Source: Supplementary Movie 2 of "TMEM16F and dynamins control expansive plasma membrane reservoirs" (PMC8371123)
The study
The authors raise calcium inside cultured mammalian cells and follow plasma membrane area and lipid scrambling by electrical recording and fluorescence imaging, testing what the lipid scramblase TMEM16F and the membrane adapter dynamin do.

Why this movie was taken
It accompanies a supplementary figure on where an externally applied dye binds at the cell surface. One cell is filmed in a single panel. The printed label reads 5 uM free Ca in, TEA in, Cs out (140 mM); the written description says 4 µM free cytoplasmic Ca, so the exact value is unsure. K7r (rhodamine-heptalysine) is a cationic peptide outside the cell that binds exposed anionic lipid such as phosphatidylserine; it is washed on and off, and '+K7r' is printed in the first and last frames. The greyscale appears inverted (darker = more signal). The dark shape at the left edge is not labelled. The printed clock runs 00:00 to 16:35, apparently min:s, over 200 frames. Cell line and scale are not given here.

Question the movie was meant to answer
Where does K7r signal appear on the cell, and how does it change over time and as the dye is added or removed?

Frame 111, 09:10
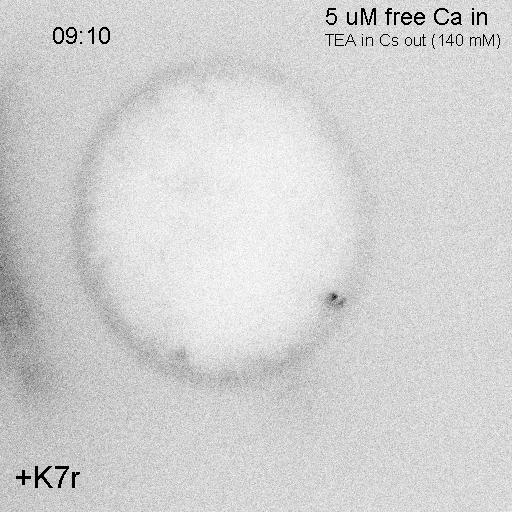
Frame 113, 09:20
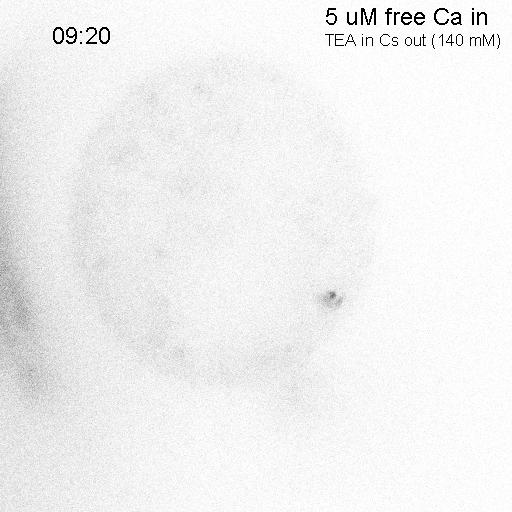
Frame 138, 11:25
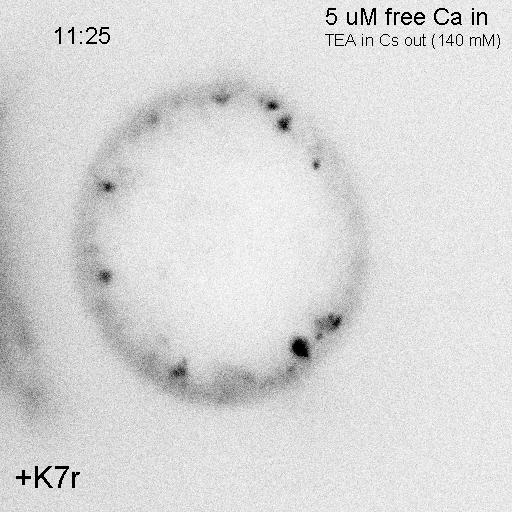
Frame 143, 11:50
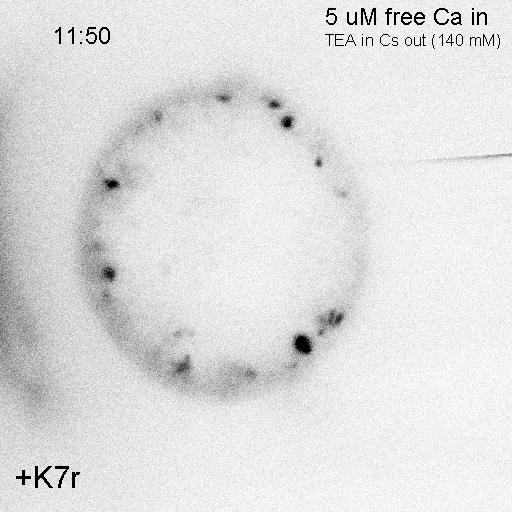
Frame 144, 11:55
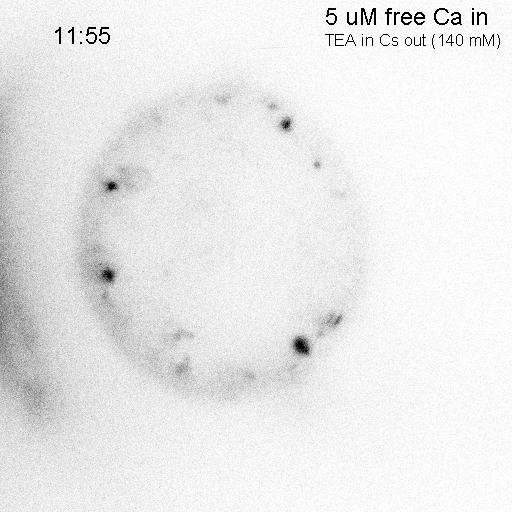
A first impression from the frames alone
Rim binding is strongest in the two applications with the least free dye, and follows different kinetics there. The frames show two response patterns rather than one rising trend. With a strong bath signal (up to 09:10, and 13:45-14:55) the rim is weak or appears at once and then declines. With a weak bath signal (10:20-11:45, 15:35-16:35) the rim builds over about a minute and ends far stronger. A single set of sites slowly exposed by TMEM16F should bind more, not less, when more peptide is supplied. Electrostatic binding of a heptalysine is known to depend strongly on ionic strength and competing cations. The two patterns could therefore reflect different solutions or incomplete solution exchange, genuine swings in anionic lipid exposure, or an effect of concentrated peptide on the membrane, such as screening charge, promoting pocket closure or rhodamine quenching. The tenfold gain in binding per free dye described in the notes partly rests on comparing these patterns, so this affects the main conclusion.

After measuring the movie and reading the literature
Cell staining jumps when dye applications switch
In one filmed cell, a dye that marks exposed negatively charged lipids built up slowly and strongly in two applications with less free dye, but bound at once and more weakly in the one application between them that had more, probably because of how the solutions were delivered, which the movie cannot prove.

The cause of this pattern is untested: there is one cell, one reversal, and no solution log. What can be shown is the pattern itself.

K7r is a positively charged fluorescent peptide that sticks to negatively charged lipid exposed when TMEM16F scrambles the membrane. The first reader noticed that the cell edge was brightest when the bath held least dye. I measured the rim above its local bath through all 200 frames.

The core is real. In the fifth application (bath 22-25) the rim excess climbs steadily from about 6 to 50. In the sixth (bath 37-45) it is 37 in the first labelled frame and settles at 26-28. In the seventh (bath about 25) it reaches 94. All 6 rim sectors show this order. It is not a display effect: the cell centre does not scale with the bath, noise follows one curve, and dye is seen arriving mid-scan. Nor is it focus between the fifth and sixth (r=0.82-0.83).

Several results narrow the claim. The fourth application creeps upward and is weak, as expected early in activation, and the cell moved before the fifth. Two earlier low-bath applications gave weak rims. The decline in the sixth is small. A step in the seventh coincides with an edge shift, and a fixed band there fluctuates. So 3 of 4 named applications carry the contrast.

If lipid exposure alone set the signal, the seventh should start near the fifth's end. It starts at 18 and re-climbs, so I infer that loading is slow there. Delivery was visibly uneven: dye flashes onto the left rim during a labelled wash, and the last wash never cleared the bath. A solution or perfusion difference, on top of rising exposure, is my best explanation (about 55%). Slow supply alone cannot give a higher plateau with less dye, so affinity, exposed lipid or quenching must differ too. Real exposure swings (about 23%) and peptide effects (about 12%) remain.

The paper does not report it. Supplementary Fig. 5 shows one 'after' frame, from the fifth application. Supplementary Fig. 4, another cell, rises from pulse to pulse without a dip. Supplementary Figs 1-2 and main Figs 1-2 add no bath or pulse series for K7r. The reply to reviewers describes continuing increase. Neither other movie opened can test it.

Practical meaning, for this movie only: K7r brightness should not be read as a direct time course of lipid exposure. Reversible labelling of exposed compartments, the paper's point, is largely untouched. Alternating two K7r concentrations in one solution, with bath and capacitance recorded, would settle it.

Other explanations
1. Real change in lipid exposure or pocket opening at constant solution (about 23%). For: exposure rises overall; the authors describe lateral spread and more pockets opening. Against: growth rate changes at the dye switches and 7 restarts below the end of 5.
2. Effect of concentrated peptide itself: charge screening, pocket closure, rhodamine self-quenching (about 12%). For: the order in 5, 6, 7. Against: only about 1.7-fold bath difference; applications 2-3 show low dye does not itself give a strong rim. Not excluded.
3. Gain, laser or display scaling (about 4%). Against: centre does not scale with bath, one noise-mean curve, mid-scan dye bands. A roughly uniform 1.1-fold brightening at frames 168-170 is unexplained.
4. Focus or movement (about 6%). Against, for 5 versus 6: same rim texture, same order in depth-integrated signal. For: the step at frame 187 and the fixed-band fluctuations in 7. For 4 versus 5 it is a real problem.
Activation time alone explains the weak application 4, but not the drop in 6.

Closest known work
Nearest: PMC8371123 (source, opened): same movie; reports reversible, growing K7r binding. Left as new: within this cell, binding speed and strength change at dye switches and oppose the bath level in 5, 6 and 7.
PMC6345885 (passages opened): same probe in Jurkat cells, K7r and membrane area rise in parallel; ion replacement reduces or abolishes expansion. K7r bath level is not varied.
PMC5944241 (passages opened): lysine octamer on partly anionic bilayers, partly reversible after a 10-min rinse, shifts surface charge positive. Model bilayer, no alternating solutions.
PMC5487340 (passages opened): a MARCKS peptide binds PS electrostatically and is hard to wash off.
Ionic-strength sensitivity of basic-peptide binding is established knowledge; I opened no paper measuring it for heptalysine.

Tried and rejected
Uniform gain or display change: rejected. Focus difference between 5 and 6: rejected. 'Low bath always gives a strong rim': rejected by applications 2 and 3. Grouping 4 with 6: rejected on kinetics, and the cell moved and shrank. A single bright sector driving the result: rejected, 6 of 6 sectors agree. Fixed-radius rim band replaced by a tracked rim because it fluctuates in 7. The gain-2.5 view was unreadable. Movies 1 and 3: neither varies free K7r.

